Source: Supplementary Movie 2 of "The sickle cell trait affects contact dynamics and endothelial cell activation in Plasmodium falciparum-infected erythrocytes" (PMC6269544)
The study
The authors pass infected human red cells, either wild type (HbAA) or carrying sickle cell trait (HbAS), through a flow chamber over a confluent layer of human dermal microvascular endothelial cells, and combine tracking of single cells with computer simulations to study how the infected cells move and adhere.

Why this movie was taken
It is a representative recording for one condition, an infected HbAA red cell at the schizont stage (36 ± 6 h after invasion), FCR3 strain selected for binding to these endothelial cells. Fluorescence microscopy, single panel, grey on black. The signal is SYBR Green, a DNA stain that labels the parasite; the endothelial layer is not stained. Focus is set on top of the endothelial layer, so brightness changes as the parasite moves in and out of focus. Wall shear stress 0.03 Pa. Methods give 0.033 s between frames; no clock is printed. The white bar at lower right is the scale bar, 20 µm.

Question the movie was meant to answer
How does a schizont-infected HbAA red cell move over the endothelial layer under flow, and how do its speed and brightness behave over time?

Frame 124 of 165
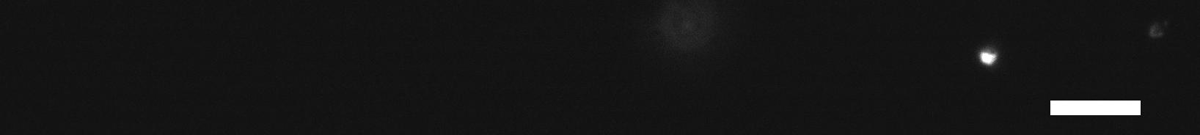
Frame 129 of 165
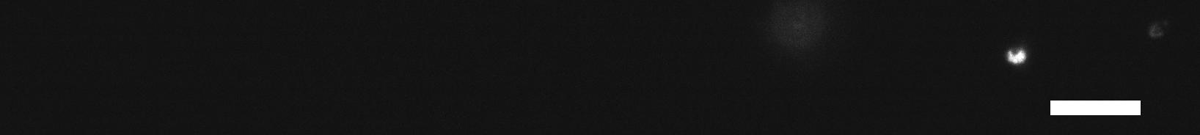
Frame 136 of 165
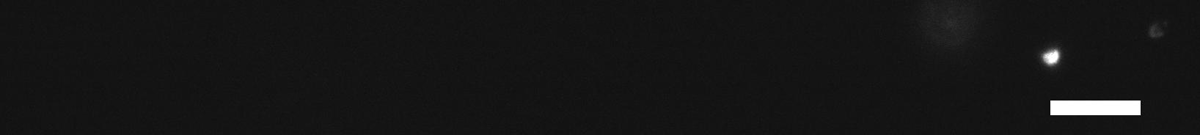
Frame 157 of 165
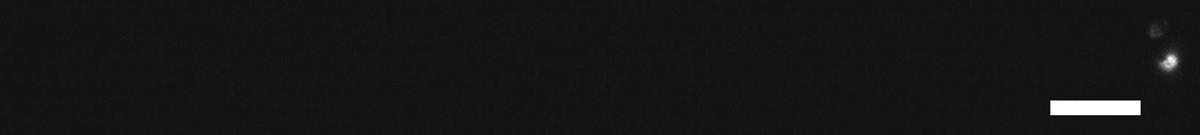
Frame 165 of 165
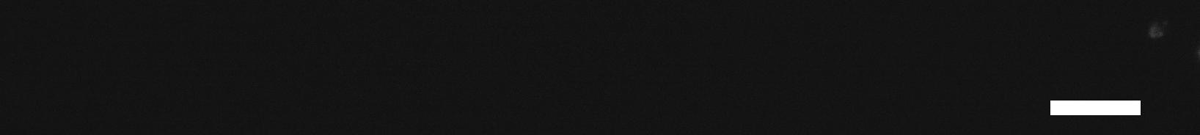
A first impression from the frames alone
The sideways excursion takes the roller past the adherent cell at about one cell width, then reverses. Seen: the roller shifts about 2 µm away from the side where both the overtaking cell and the stationary parasite lie. It draws level with the stationary parasite near frame 155, about 7 µm to its side by the scale bar, and regains its earlier line by about 160. Inference: 7 µm is about one red-cell diameter, so on its former line the roller would probably have touched the adherent cell. The notes considered the overtaking cell, a bump and bond loss, but not the adherent host cell as an obstacle. That could explain why the path returns after passage. Against it, the shift begins about 18 µm upstream, which is early for an obstacle this size, so both neighbours may contribute. If adherent cells deflect rollers, they could influence where later infected cells bind.

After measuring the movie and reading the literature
A passing cell nudges a malaria-infected rolling cell
In one movie, a malaria-infected red cell rolling over endothelium swings about 2.4 µm sideways and partly out of focus just as a faster cell overtakes it and before it reaches a stuck infected cell, while in two other movies rollers did step about 1 µm aside right next to a stuck cell.

A schizont-infected cell rolls at about 40 µm/s, then near the end of the movie swings sideways. The excursion is real: 2.4 µm away from a stuck parasite between frames 134 and 149, and back by about frame 160, at up to 9.6 µm/s against about 5.4 before. It passes the stuck cell at 7.4 µm. Three centroid definitions agree and the stuck parasite stays sharp and still, so this is neither tracking error nor focus drift. Light from the overtaking cell briefly shows refracting outlines round the stuck parasite, so it probably has a cell body.

What counts against the stuck cell as cause comes first. Over the last 8 µm before drawing level, where an obstacle should push hardest, the roller moves 0.42 µm towards it. It is already turning back 7.4 µm upstream. Its supposed earlier line was the end of a slow drift; its usual line would have passed at the same 7.5 µm.

The overtaking cell fits better. At 163 µm/s it draws level at frames 141-142. About two-thirds of the shift falls in frames 140-146, with the stuck cell still 14-20 µm away. The gap between the moving cells opens from 8 to 10 µm, and the overtaker shifts the opposite way, more than masking error, which is at most 1 px. The roller blurs and speeds from 31 to 44 µm/s, consistent with lift. This is one encounter: the push is inferred, its mechanism untested, and the fast return unexplained. Endothelial relief, which is not imaged, remains possible; slower wanders of 1-2 µm occur with no neighbour visible.

The reader's wider idea gains more from other movies. In Movies 12 and 3 (gaps 5.7 and 7.9 µm, no overtaker visible) rollers step outward 0.68 and 1.25 µm over those last 8 µm; at virtual obstacle positions along the same paths 0.8-0.9% and none do as much. So 2 of 3 contact-range passes satisfy the strict test and Movie 2 does not. Three wider passes in Movie 10 show no such step; one in Movie 3 is within its wander. Only two clean cases exist, with a thin margin in Movie 3 and a stuck cell partly under the scale bar in Movie 12.

The paper reports forward speed and brightness only; Fig. 1d stops at 4 s, before the event, and the Fig. 3 simulation shows one isolated cell. The nearest paper opened, on tumour cells meeting adherent neutrophils, does not measure sideways paths. Many passes, mapped by gap and with no third cell, are needed.

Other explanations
1. Stuck cell as sole or main obstacle here (about 15%). For: closest pass 7.4 µm, and 2 of 2 comparable passes elsewhere go outward near the stuck cell. Against: the fixed-place test fails here (-0.42 µm over the last 8 µm; 81% of virtual obstacle positions do as well or better), while Movie 12 (+0.68, 0.8-0.9%) and Movie 3 (+1.25, none) pass it.
2. Both neighbours in turn: within the modest contribution above; not excluded. The largest step within 20 µm upstream (1.63 µm) exceeds all 264 virtual positions, but the overtaker shares that stretch.
3. Endothelial relief or uneven receptors (about 15%). For: slower wanders of 1.3 µm (frames 30-65) and 2 µm (frames 100-134) occur without a near neighbour; defocus could be climbing a bump; it could explain the return. Against: nearly twice the speed of any earlier wander, and timing matches the overtaker. The endothelium is not imaged, so this cannot be tested.
4. Unlabelled cells (under 5%): magnet-purified cells at 1 million per ml.
5. Tracking, scale-bar or focus artefact (under 3%): three centroid definitions agree within about 1 px; stuck cell sharp and still.

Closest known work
PMC3281875 (passages opened) is nearest: side-view flow measurement and simulation of tumour cells approaching or colliding with an adherent neutrophil. Same: an adherent cell disturbs near-wall flow and nearby cells. Differs: other cell types, vertical plane, no sideways path. Left as new: 1-2 µm sideways steps of rolling infected red cells near another cell, in 3 passes only.
PMC7066226 (passages opened): rolling paths of infected red cells; passages read report no deflection at neighbours.
PMC3110418 (not opened, abstract): sideways rolling on asymmetric receptor patterns, a rival mechanism.
PMC3665641 (not opened): infected-cell cytoadherence under flow.
Lead from memory only: multiparticle adhesive dynamics of rolling leukocytes; not found by search.

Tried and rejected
Stage focus drift. Saturation or asymmetry bias. Hidden labelled overtakers during earlier wanders (residual 0.6 grey or less; about 15 when the overtaker is near). Simple-blob overtaker centroid, biased by the roller mask, redone by template fit with a fake-mask control; fits at frames 145-146 discarded. The automatic Movie 3 track jumped because of misplaced frames, so it was rebuilt by position. Movie 10 step near x = 45 is its landing phase. Scale-bar fragments listed as static objects in a check ignored. Movie 12 scale-bar masking: the roller's top edge, clear of the bar, also shifts and the offset persists beyond the bar.

